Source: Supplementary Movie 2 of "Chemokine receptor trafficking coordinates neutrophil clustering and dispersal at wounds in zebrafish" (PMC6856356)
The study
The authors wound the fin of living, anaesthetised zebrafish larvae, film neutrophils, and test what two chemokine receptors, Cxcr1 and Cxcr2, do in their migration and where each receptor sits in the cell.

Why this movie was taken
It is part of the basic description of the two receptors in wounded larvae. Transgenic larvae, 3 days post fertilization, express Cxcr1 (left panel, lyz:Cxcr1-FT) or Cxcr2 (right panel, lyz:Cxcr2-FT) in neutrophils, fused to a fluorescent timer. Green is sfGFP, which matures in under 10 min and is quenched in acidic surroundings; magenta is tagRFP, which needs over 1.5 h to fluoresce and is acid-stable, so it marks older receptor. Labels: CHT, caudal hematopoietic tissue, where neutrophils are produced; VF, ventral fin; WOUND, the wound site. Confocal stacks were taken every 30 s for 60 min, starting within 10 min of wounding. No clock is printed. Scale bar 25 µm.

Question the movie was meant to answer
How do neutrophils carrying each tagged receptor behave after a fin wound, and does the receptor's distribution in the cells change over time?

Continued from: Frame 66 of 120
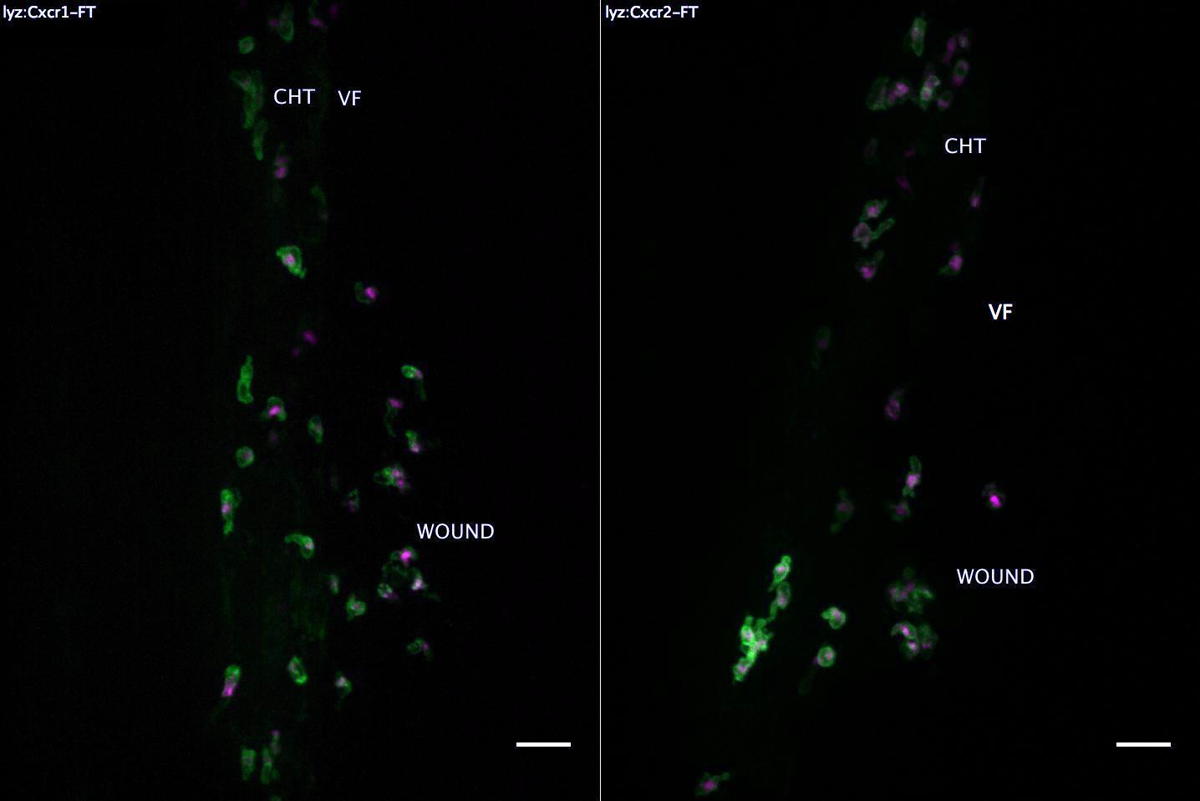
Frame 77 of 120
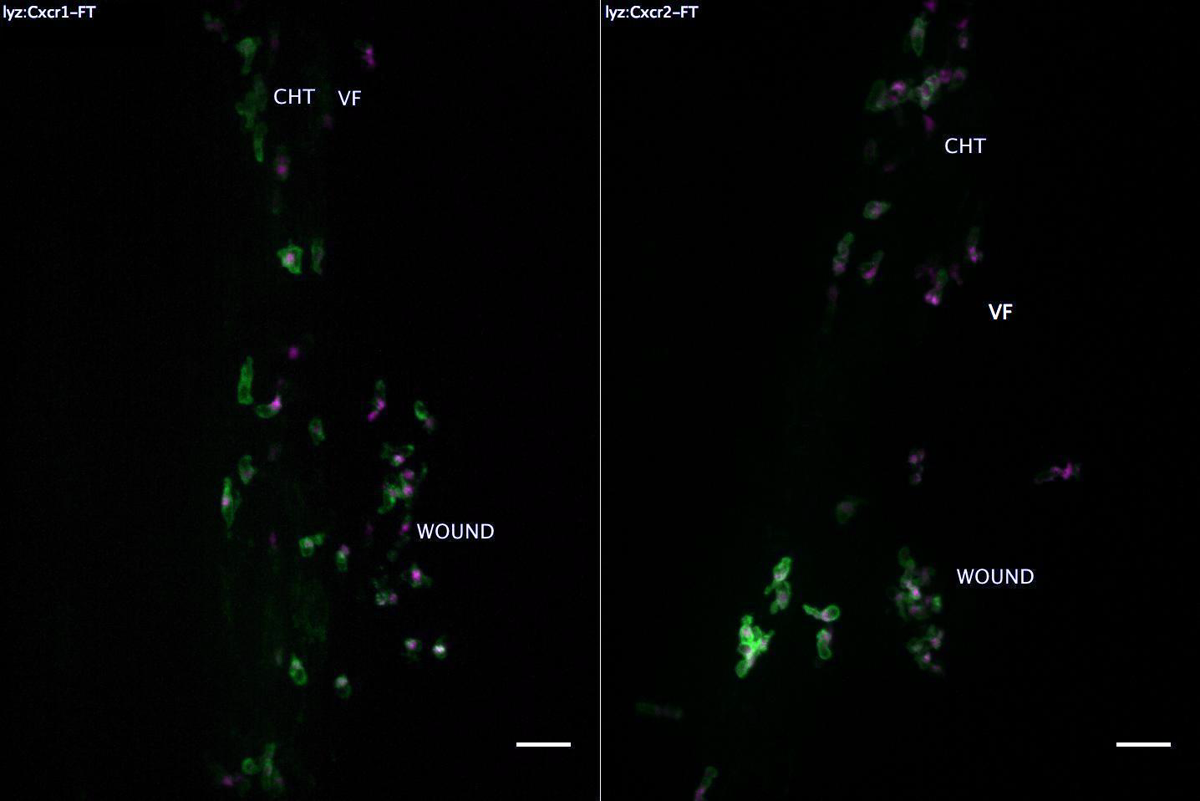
Neutrophils at the wound are redistributing between gathering points, so attraction is probably local and shifting rather than set by one fixed centre. The second Cxcr1-FT cluster gathers neighbours and what looks like a cell from the tissue side, which crawls nearly 50 µm, while the older loosened group thins around the rounded, punctate cell, which does not move. One cell leaves that group, moves about 30 µm along the fin, then rounds up beside another. A tagRFP-rich fin cell starts slowly, then runs toward the new cluster at over 10 µm/min, fitting a strengthening or newly sensed cue.

In the Cxcr2-FT fin, an incoming cell stretches and merges with the nearer wound group, while one behind it stalls short. The probable long-distance traveller heads about 30 µm outward again, weakening the idea that it was guided back to the cluster.

Clustered Cxcr1-FT cells show sfGFP as separate bright puncta, as expected of receptor in non-acidic endosomes, while Cxcr2-FT rims around tagRFP stay more continuous. The freshly rounded Cxcr1-FT cell shines strongly in both signals, so much of its receptor is not acid-quenched.

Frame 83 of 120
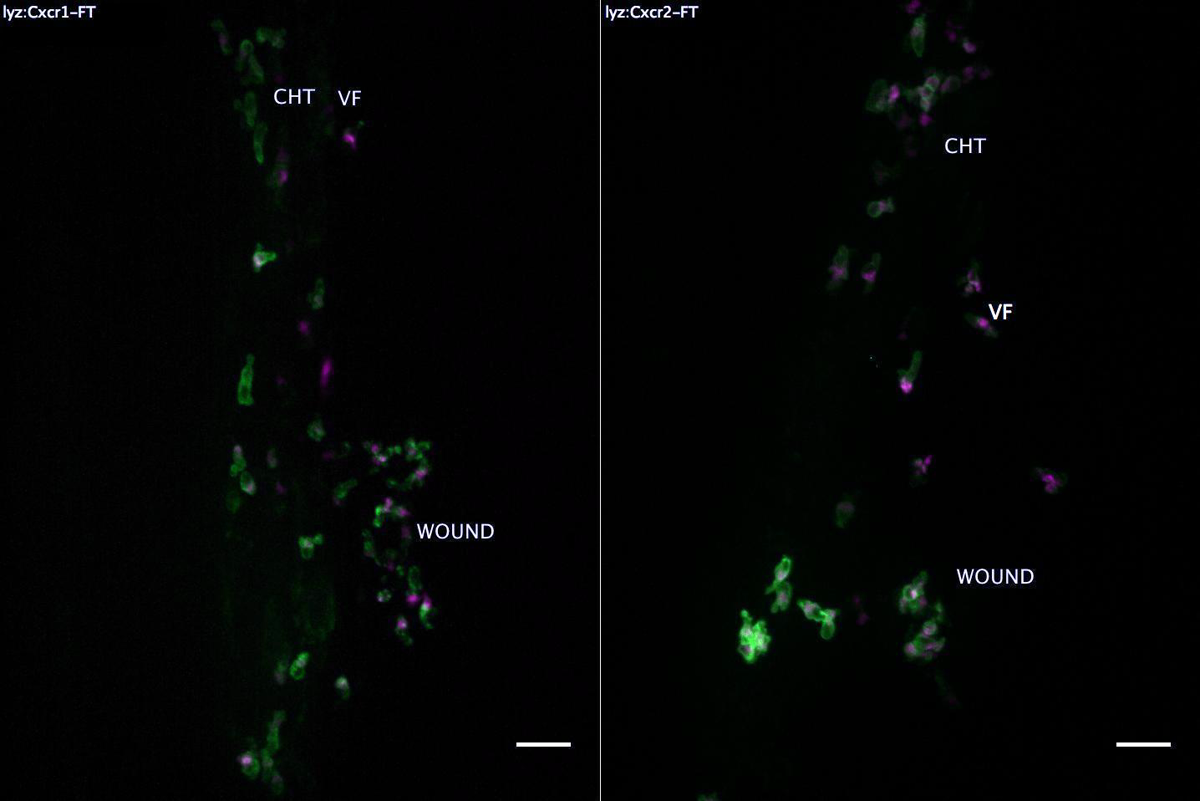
Neutrophils are now filling in the space between the two Cxcr1-FT gathering points, so these clusters look like temporary peaks in a shared response rather than separate destinations. The upper cluster opens into an arc as an outlying cell crawls about 15 µm into it. A Cxcr1-FT cell leaves the tissue's edge, pauses, then covers most of about 27 µm to the wound, helping form a loose ring. The rounded, doubly bright cell and its partner resume crawling back toward the wound, so rounding was a pause rather than lasting arrest or death. Short-range signals from the wound or other neutrophils could draw them in.

Two touching Cxcr2-FT fin cells separate: one moves outward, while the other stretches, runs toward the wound and slows after nearly 40 µm. Their opposite choices argue against uniform guidance. The Cxcr2-FT wound groups tighten, and the far traveller stalls.

Clustered Cxcr2-FT cells keep sfGFP rims. Cxcr1-FT cells in the fin instead carry beads and clumps of sfGFP, even where they are well separated, while those in the tissue keep even rims. Internalisation into non-acidic vesicles is the likely reading, with deformation adding to the broken look.

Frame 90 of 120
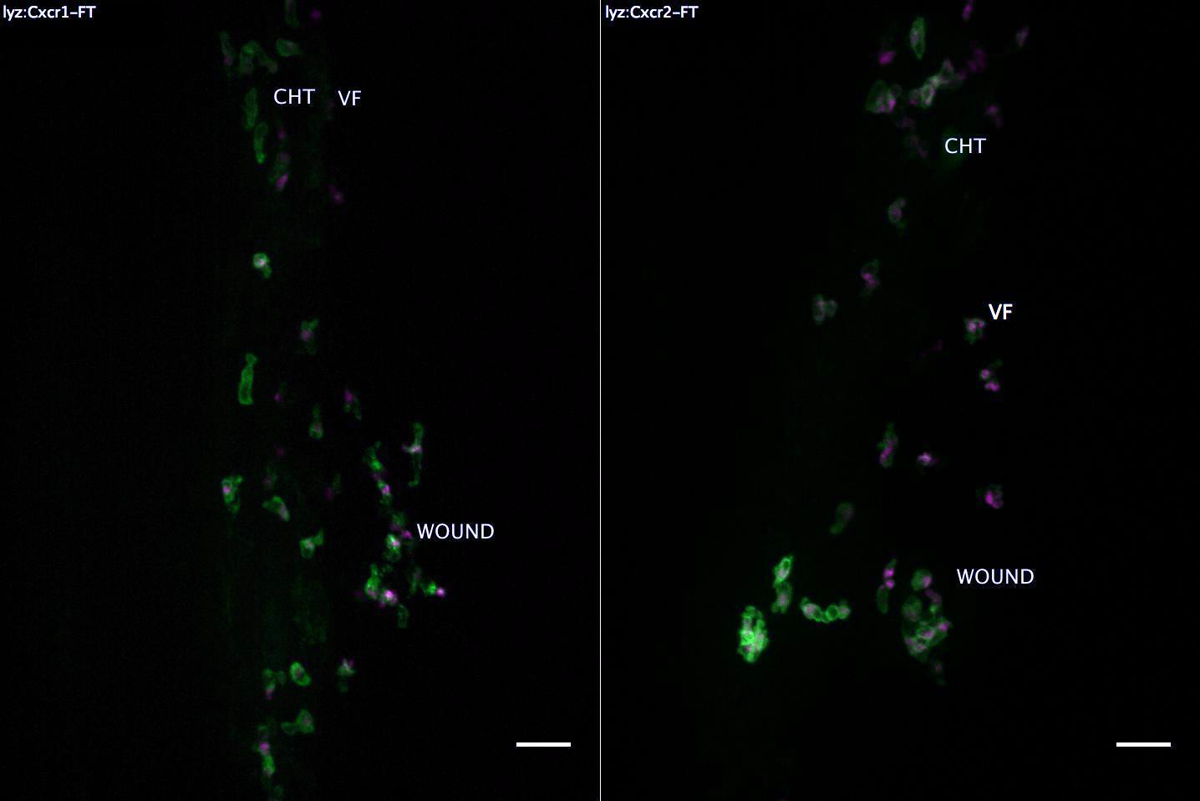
Neutrophils at the wound now move as streams between gathering points, which supports short-lived, shifting attraction. The Cxcr1-FT ring collapses: cells from the upper arc stretch into a chain toward the lower group, and one elongated cell crawls about 35 µm into it in roughly 3 min. The lower group tightens while the upper one thins to a few strands. It tightens around the place where the rounded, punctate cell has sat for over a quarter of an hour, so that cell, or the damaged tissue under it, may mark a lasting focus to which attraction returns, perhaps relayed by the neutrophils themselves, though no signal is visible.

In the Cxcr2-FT fin, guidance looks more uniform than before. Several cells advance about 20-30 µm toward the wound, and the far traveller turns back inward, covering most of its 27 µm in a short run. A tagRFP-rich cell arrives from the tissue side, and the two wound groups rejoin, so their split was temporary.

Cxcr1-FT cells carry bright sfGFP clumps with broken outlines. Clustered Cxcr2-FT rims look dimmer as the group spreads but still encircle tagRFP spots, so the receptors now look differently distributed: Cxcr1 largely in vesicles, Cxcr2 mostly kept at the surface.

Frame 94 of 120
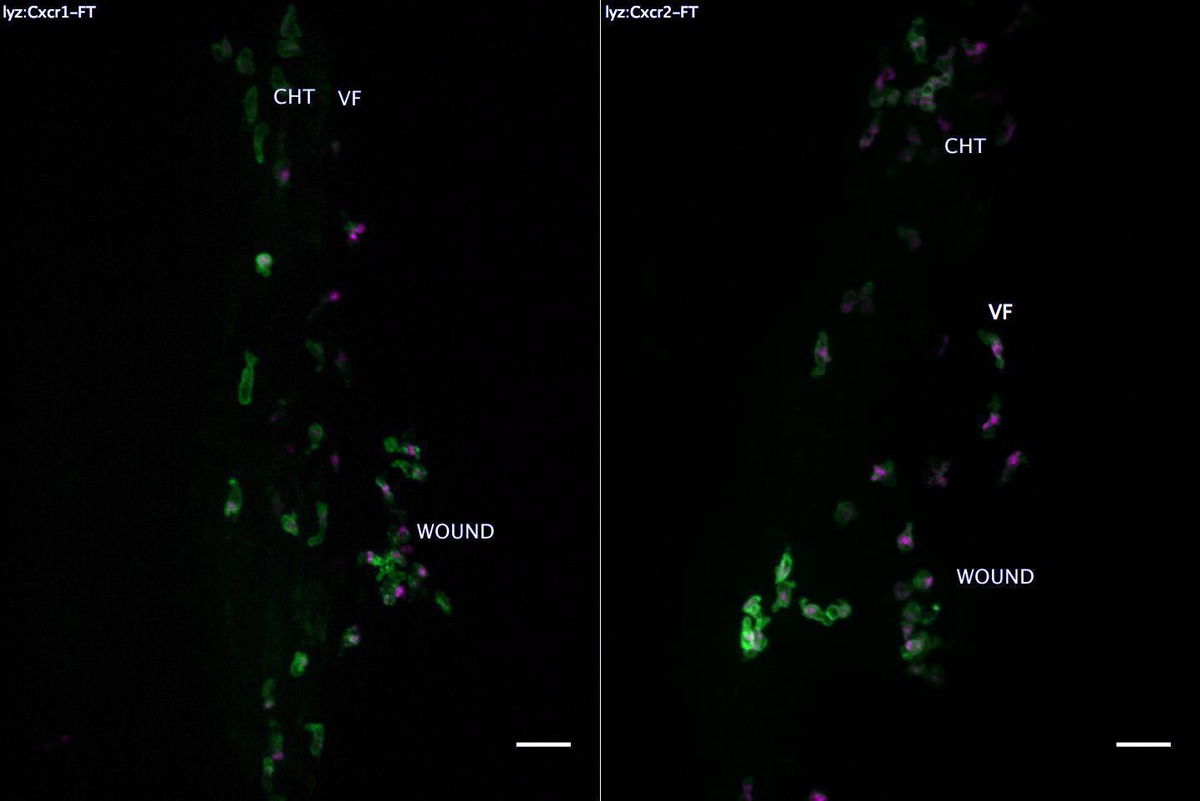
Neutrophils at the wound reverse course again, so its gathering points re-form and loosen within minutes. The Cxcr1-FT upper group, which I described as thinning to strands, recondenses within about a minute and then opens into separate cells. Its loss to the lower group was therefore only partial, even as that group packs tighter. One cell on the lower group's outer side stays apart, while a tagRFP-rich cell steadily covers about 18 µm of fin toward the wound and another nears from the opposite side.

The tagRFP-rich Cxcr2-FT arrival turns back about 20 µm up the fin, with an sfGFP-bearing tail trailing, instead of joining the cluster. Among the far fin cells, one advances nearly 20 µm as another retreats as far, so the recent uniform guidance was brief. The Cxcr2-FT cluster loosens, and even the static bright group opens slightly in place.

Cxcr2-FT rims at the wound look dim and tagRFP spots stand out, but rims persist as cells separate. Modest internalisation or reduced overlap could explain this.

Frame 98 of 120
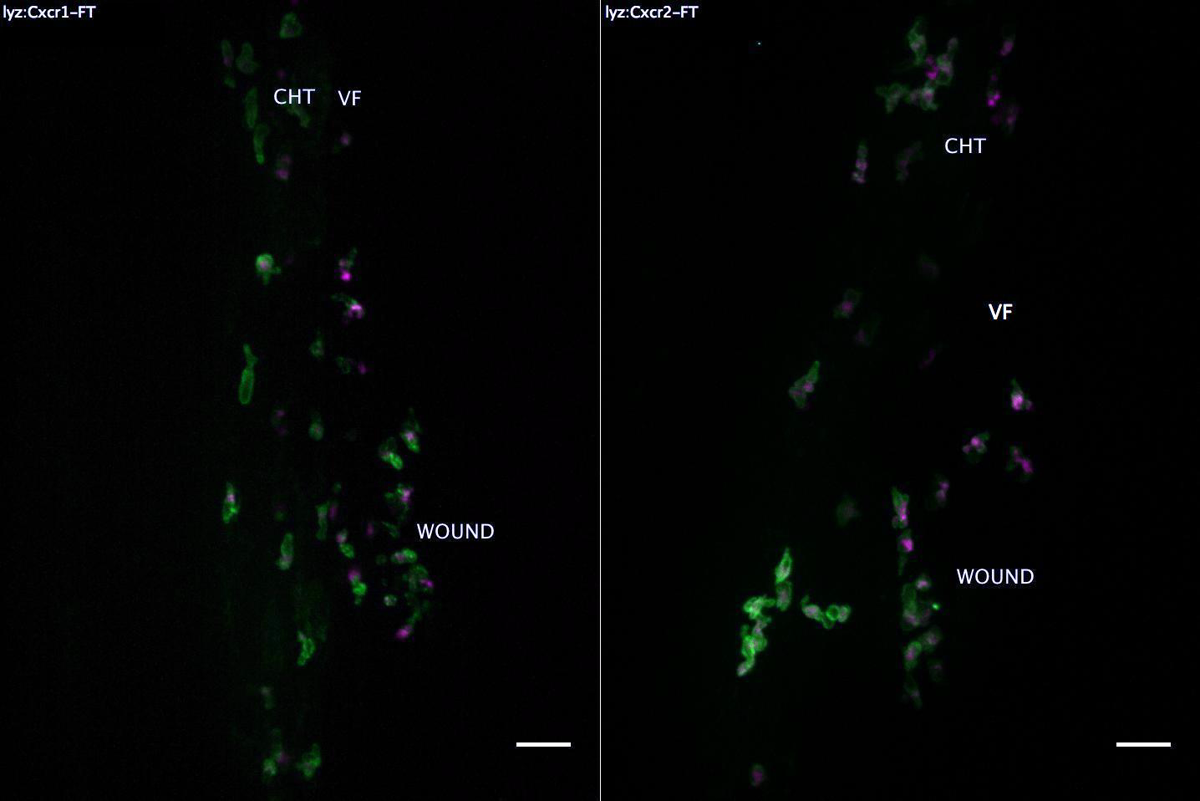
Neutrophils at the wound keep trading cohesion for movement, and in both lines fin cells still head inward nearly an hour after wounding, so guidance persists while clusters stay short-lived. The tight lower Cxcr1-FT group starts opening within 30 s and becomes a loose arc. One cell backs about 11 µm toward the hematopoietic tissue, while a neighbour crawls about 24 µm up the group's tissue side. Weak adhesion or a fading local attractant would allow this. Of two tagRFP-rich fin cells, one advances about 18 µm, while the other pauses for over a minute before resuming.

The Cxcr2-FT arrival that had turned back now waits just short of the cluster, and a second fin cell crawls about 20 µm toward the wound, stretches and queues behind it. A far fin cell advances about 25 µm and another about 13 µm, while a third barely moves. The bright group lengthens along the tissue without dispersing.

Separating Cxcr1-FT cells show sfGFP in patches and puncta instead of the even rims seen in the tissue, so the pattern belongs to single cells, not to overlap. Cxcr2-FT rims remain dim but traceable in travelling and clustered cells.

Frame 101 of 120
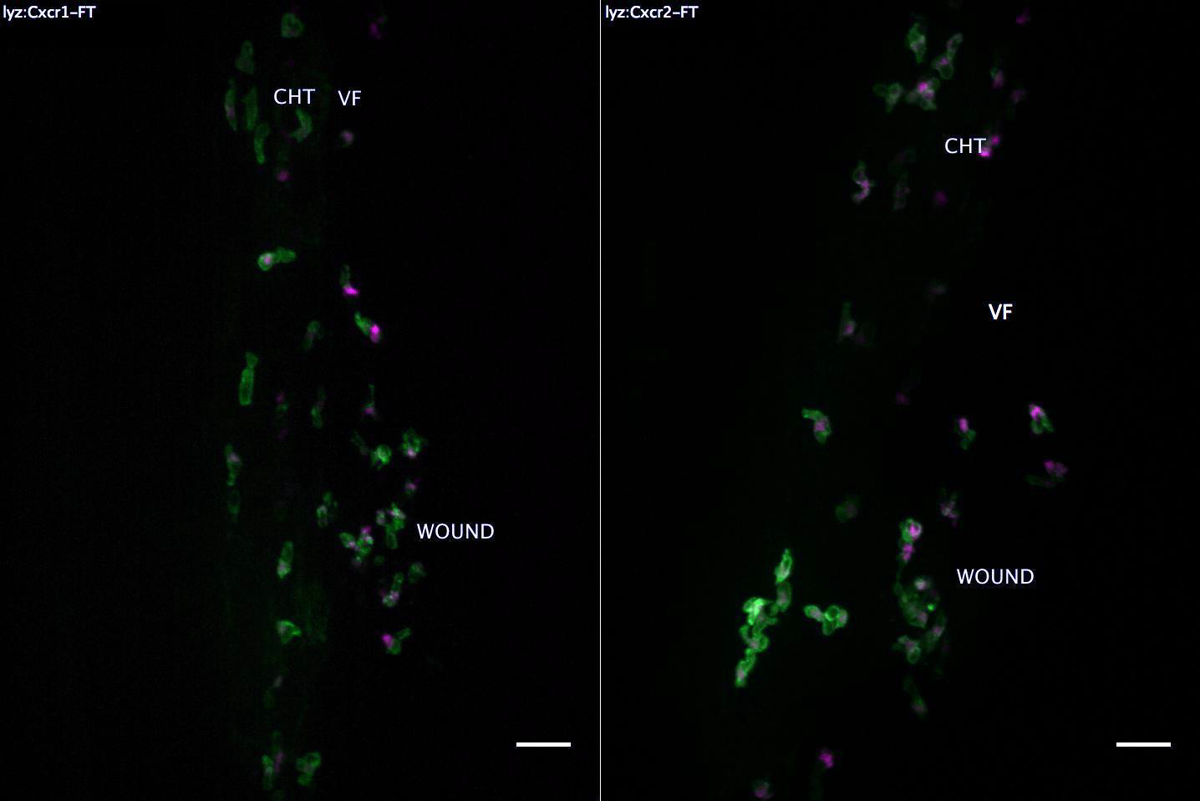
Neutrophils at the wound regroup within 90 s while recruitment continues, so local contact or short-range attraction seems to keep reshaping clusters. The loosened Cxcr1-FT arc splits: cells beside the tissue meet in a compact knot, others gather next to it, and a few stay apart farther along the wound. Three tagRFP-rich fin cells keep approaching, covering about 6, 13 and 17 µm, each with tagRFP forward and sfGFP trailing. In zebrafish leukocytes moving to wounds, the microtubule-organising centre shifts between the front and back of the nucleus (PMC4197085), so a vesicle pool gathered around it could sit forward during a run, although sequential channel exposure could exaggerate the offset.

The second Cxcr2-FT fin cell closes up with the arrival it queued behind, but two far fin cells move about 13-15 µm sideways or outward, so persistent inward guidance, as I described it last time, does not hold for all cells. A Cxcr2-FT cell in the hematopoietic tissue advances about 18 µm toward the wound's level; the bright group stays put.

Cxcr1-FT wound cells keep sfGFP in patches and puncta, while Cxcr2-FT cells keep more even outlines.

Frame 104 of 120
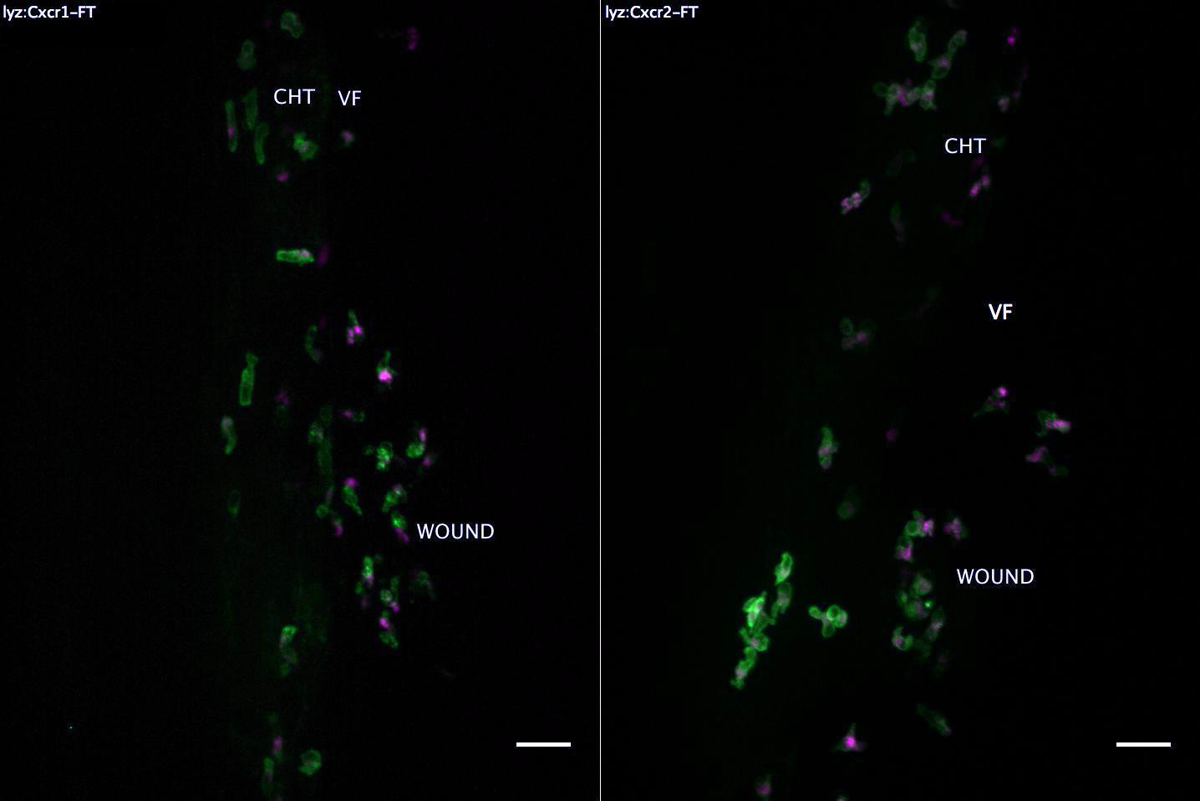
Wound neutrophils again choose separate routes within 90 s, so the knot's cells were not held by strong adhesion. The compact Cxcr1-FT knot stretches and divides: one cell heads up the wound edge, while others merge with the group farther down. Above them, two tagRFP-rich fin cells run about 20 µm toward the wound, roughly 13 µm/min, but the third turns toward the hematopoietic tissue. Inside that tissue, one cell elongates and vanishes, probably into the circulation or out of focus.

A Cxcr2-FT fin cell goes about 20 µm outward and another leaves the cluster's far end by about 14 µm, while two tissue-side cells move 10-13 µm toward the wound's level.

TagRFP leads in inward and outward movers, so a fixed channel misalignment cannot explain it. In a Cxcr1-FT cell pushing across the tissue, the tagRFP spot shifts from rear to front, supporting a moving internal pool. That cell's sfGFP still forms an even outline, whereas Cxcr1-FT cells spread out along the wound carry clumps and puncta, so the receptor's redistribution goes with being in the fin.

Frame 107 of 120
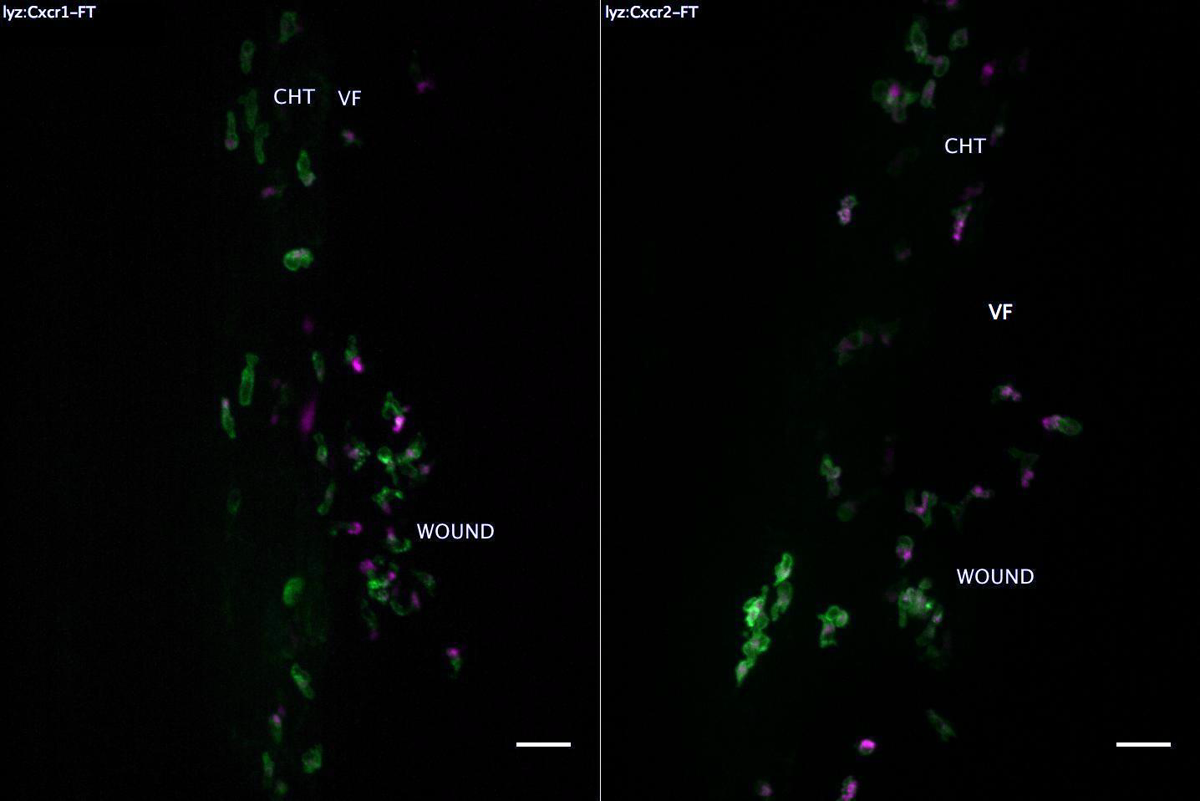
Neutrophils at the wound switch between gathering and dispersing within 90 s, as expected if attraction is short-range and cells respond independently. The lower Cxcr1-FT cells draw together within about 30 s around the spot held by the long-lived rounded cell, stay compact for another 30 s, then begin to spread. A cell on the group's outer side brightens, probably by entering the imaged depth. Cxcr2-FT wound cells split in behaviour: the lower group contracts around its centre while the upper one opens, one cell going roughly 19 µm outward.

Both Cxcr1-FT fin runners still approach. One pauses, then lunges, its tagRFP pool shifting about 15 µm in 30 s as it stretches, so these internal vesicles probably ride with cytoplasm pushed into a new protrusion. The Cxcr1-FT cell that had pushed across the hematopoietic tissue rounds up without leaving.

Brief sfGFP-only and tagRFP-only cells appear along that tissue. They fit circulating neutrophils caught between channel exposures, not cells that lack one receptor pool. Crawling Cxcr1-FT fin cells still show clumped sfGFP, unlike the even rims of cells in the tissue; Cxcr2-FT outlines stay traceable.

